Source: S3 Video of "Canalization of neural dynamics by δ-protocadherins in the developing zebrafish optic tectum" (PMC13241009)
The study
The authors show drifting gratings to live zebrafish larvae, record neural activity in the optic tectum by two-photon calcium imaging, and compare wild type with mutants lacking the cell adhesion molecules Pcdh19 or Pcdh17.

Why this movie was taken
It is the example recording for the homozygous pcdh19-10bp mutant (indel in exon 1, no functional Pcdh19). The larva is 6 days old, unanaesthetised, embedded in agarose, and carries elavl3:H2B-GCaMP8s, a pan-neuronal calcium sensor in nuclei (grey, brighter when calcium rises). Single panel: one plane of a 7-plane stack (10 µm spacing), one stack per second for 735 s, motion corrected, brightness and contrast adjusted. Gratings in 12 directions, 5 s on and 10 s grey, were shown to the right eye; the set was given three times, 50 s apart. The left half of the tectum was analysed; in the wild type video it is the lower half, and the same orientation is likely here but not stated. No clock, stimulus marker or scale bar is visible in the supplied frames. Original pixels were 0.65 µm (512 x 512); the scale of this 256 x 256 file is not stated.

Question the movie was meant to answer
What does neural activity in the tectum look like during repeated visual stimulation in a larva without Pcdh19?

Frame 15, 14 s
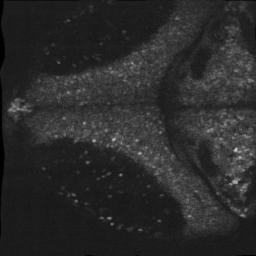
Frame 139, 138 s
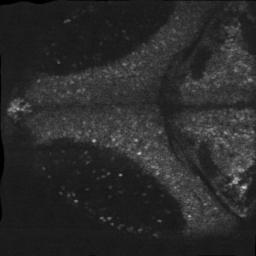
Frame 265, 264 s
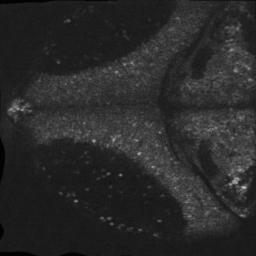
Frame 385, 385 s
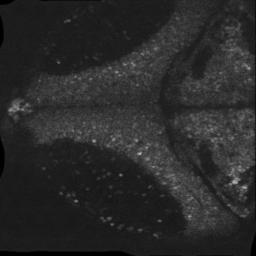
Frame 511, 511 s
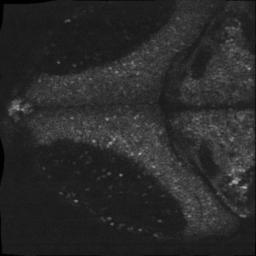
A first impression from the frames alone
Two extra surges keep the same 15 s rhythm as the gratings, as if each set held 14 stimuli. The block surges start near 36 and 51 s, 266 and 282 s, and 497 and 512 s. In each set the first grating response comes about 15 s after the second surge (66, 296, 527 s). Surges and grating responses therefore form one continuous series of 14 slots of about 15 s. Fourteen slots take 210 s, so the 230 s cycle leaves about 20 s of real blank, and 20 s plus two slots equals the stated 50 s pause. This suggests two undescribed stimuli in the pause, probably local or of another type, because they recruit a compact block and not a scatter. A timer inside the circuit is much less likely, because the timing is so exact. The onsets come from the notes; the blocks at 41, 272 and 293 s are visible in the sheets.

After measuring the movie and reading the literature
Unreported events precede each set of gratings
In three mutant fish, and in the one wild-type fish plotted in the paper's first figure, the visual brain responds about 30 and 15 seconds before each set of moving stripes, so the supposedly empty pause very probably held extra visual events that the methods do not mention.

No stimulus log was available, so the cause is inferred. The responses themselves are plain. The left tectum of this pcdh19 mutant answers the gratings shown to the right eye every 15 s. It also answers twice before each set: a block of cells in the rear left tectum lights up near 36 and 51 s, 266 and 282 s, and 496 and 512 s, with no matching block on the right. All six surges exceed every one of 18 control windows, and 27 and 30 of 126 spots respond in all three cycles, against 1 at control times.

The timing claim holds. Carrying the grating onsets back two slots predicts the first surge within 0.7 s. The second comes 0.4-1.7 s after its slot because it rises more slowly, and its timing alone is weak evidence. Across one larva of each of three mutant genotypes, 17 of 18 slots pass; the miss is the last second surge in pcdh19Δprom. Shared timing, and surges before the first grating of the recording, leave an outside event as the only likely cause.

One part of the reading fails. The other 20 s is not simply blank. In the first cycle all three mutants show a step at 16 s and an alternation in the same block until about 34 s. Later it fades: at 246 s the alternation is clear only in pcdh17, and in this movie it is within noise, though a step remains; at 476 s nothing is clear. Whether these were designed stimuli or screen transitions, and whether they were local, is untested.

The wild-type S1 Video passes in only 1 of 6 slots, which could suggest a mutant effect. The paper's own wild-type figure speaks against that: Fig 1E,F plot responses 30 and 15 s before the gratings. Why the S1 Video differs is unknown. Different direction tuning of the two surges' cells appears here but not in the other two mutants.

Methods and Fig 1C mention only gratings, grey and a 50 s gap. Later figures use only the grating period or summary statistics, so the pause events are cut out. Effects on adaptation at the first grating are conceivable but untested. Timed tectal responses are ordinary. This is a real, already plotted but undescribed protocol detail, useful to anyone treating the pause as spontaneous activity, and of little biological novelty.

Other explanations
1. Circuit timer or entrained anticipation. For: same 15 s spacing. Against: surges precede the first train; no consistent surge 15 s after the last grating (main 1.1, -1.5, -1.8; pcdh17 2.1, -1.0, -4.8; the main and pcdh17 first-cycle values exceed control maxima but coincide with the 246 s step; the 30 s slot overlaps the next S1 and cannot be used); same timing in three fish. Earlier exposure before recording cannot be excluded. About 1%.
2. Screen, projector or script-loading transitions rather than designed stimuli. For: the step at 16 s is strongest in cycle 1 and fades; nothing is documented. Against: exact slots, different S1 and S2 time courses, repeatable cells. About 20%, including a non-screen light source.
3. Mutant-specific activity. For: wild-type video 1 of 6 slots, 0 of 114 spots consistent. Against: wild-type Fig 1E,F at the same slots. About 2%.
4. Motion, bleaching or display artefact. Against: one-sided block repeated three times. Under 1%.
Why the S1 Video lacks surges is unresolved: different script, screen position or plane, or an unresponsive larva.

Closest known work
PMC13241009 (source; opened): nearest. Fig 1E,F plot the same two pause events in wild type; what remains is naming them as undescribed, externally timed slots, seeing them in three mutant movies, and the earlier 16 s event.
PMC8568047 (opened, passages): loom, checkerboard and dimming stimuli excite tectal cells and loom responses decline with repetition; shows such stimuli would suffice, no link to this protocol.
PMC5054398 (opened, passages): timed bars every 20 s, 90 s blank between trials; ordinary stimulus-locked ensembles. It cites Sumbre 2008 on entrained rhythms as memory of time interval (title only, not opened), the precedent for the timer rival.
PMC6525332 (same gene; opened by keyword): resting-state by abstract; no match for visual stimulation words.
PMC6021757 (opened by keyword): no match for entrainment.

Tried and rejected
Whole-half averages are too noisy. Opposite direction tuning of S1 and S2 cells: 1 of 3 mutants. Recurrence of the 4 s alternation at 246 s in the main movie: within noise (11% of windows), clear only in pcdh17; in pcdh19Δprom even the cycle-1 value is exceeded once (maximum 2.22 against 1.45), so there the evidence is its confinement to the block. S1 and S2 maps are similar in main (r 0.68) and pcdh17 (0.84) but unrelated in pcdh19Δprom (0.01), so a shared cell group is not general. Mutant-specific reading rejected by Fig 1E,F. Neither S2 onset nor its stimulus type can be fixed at 2 s sampling.

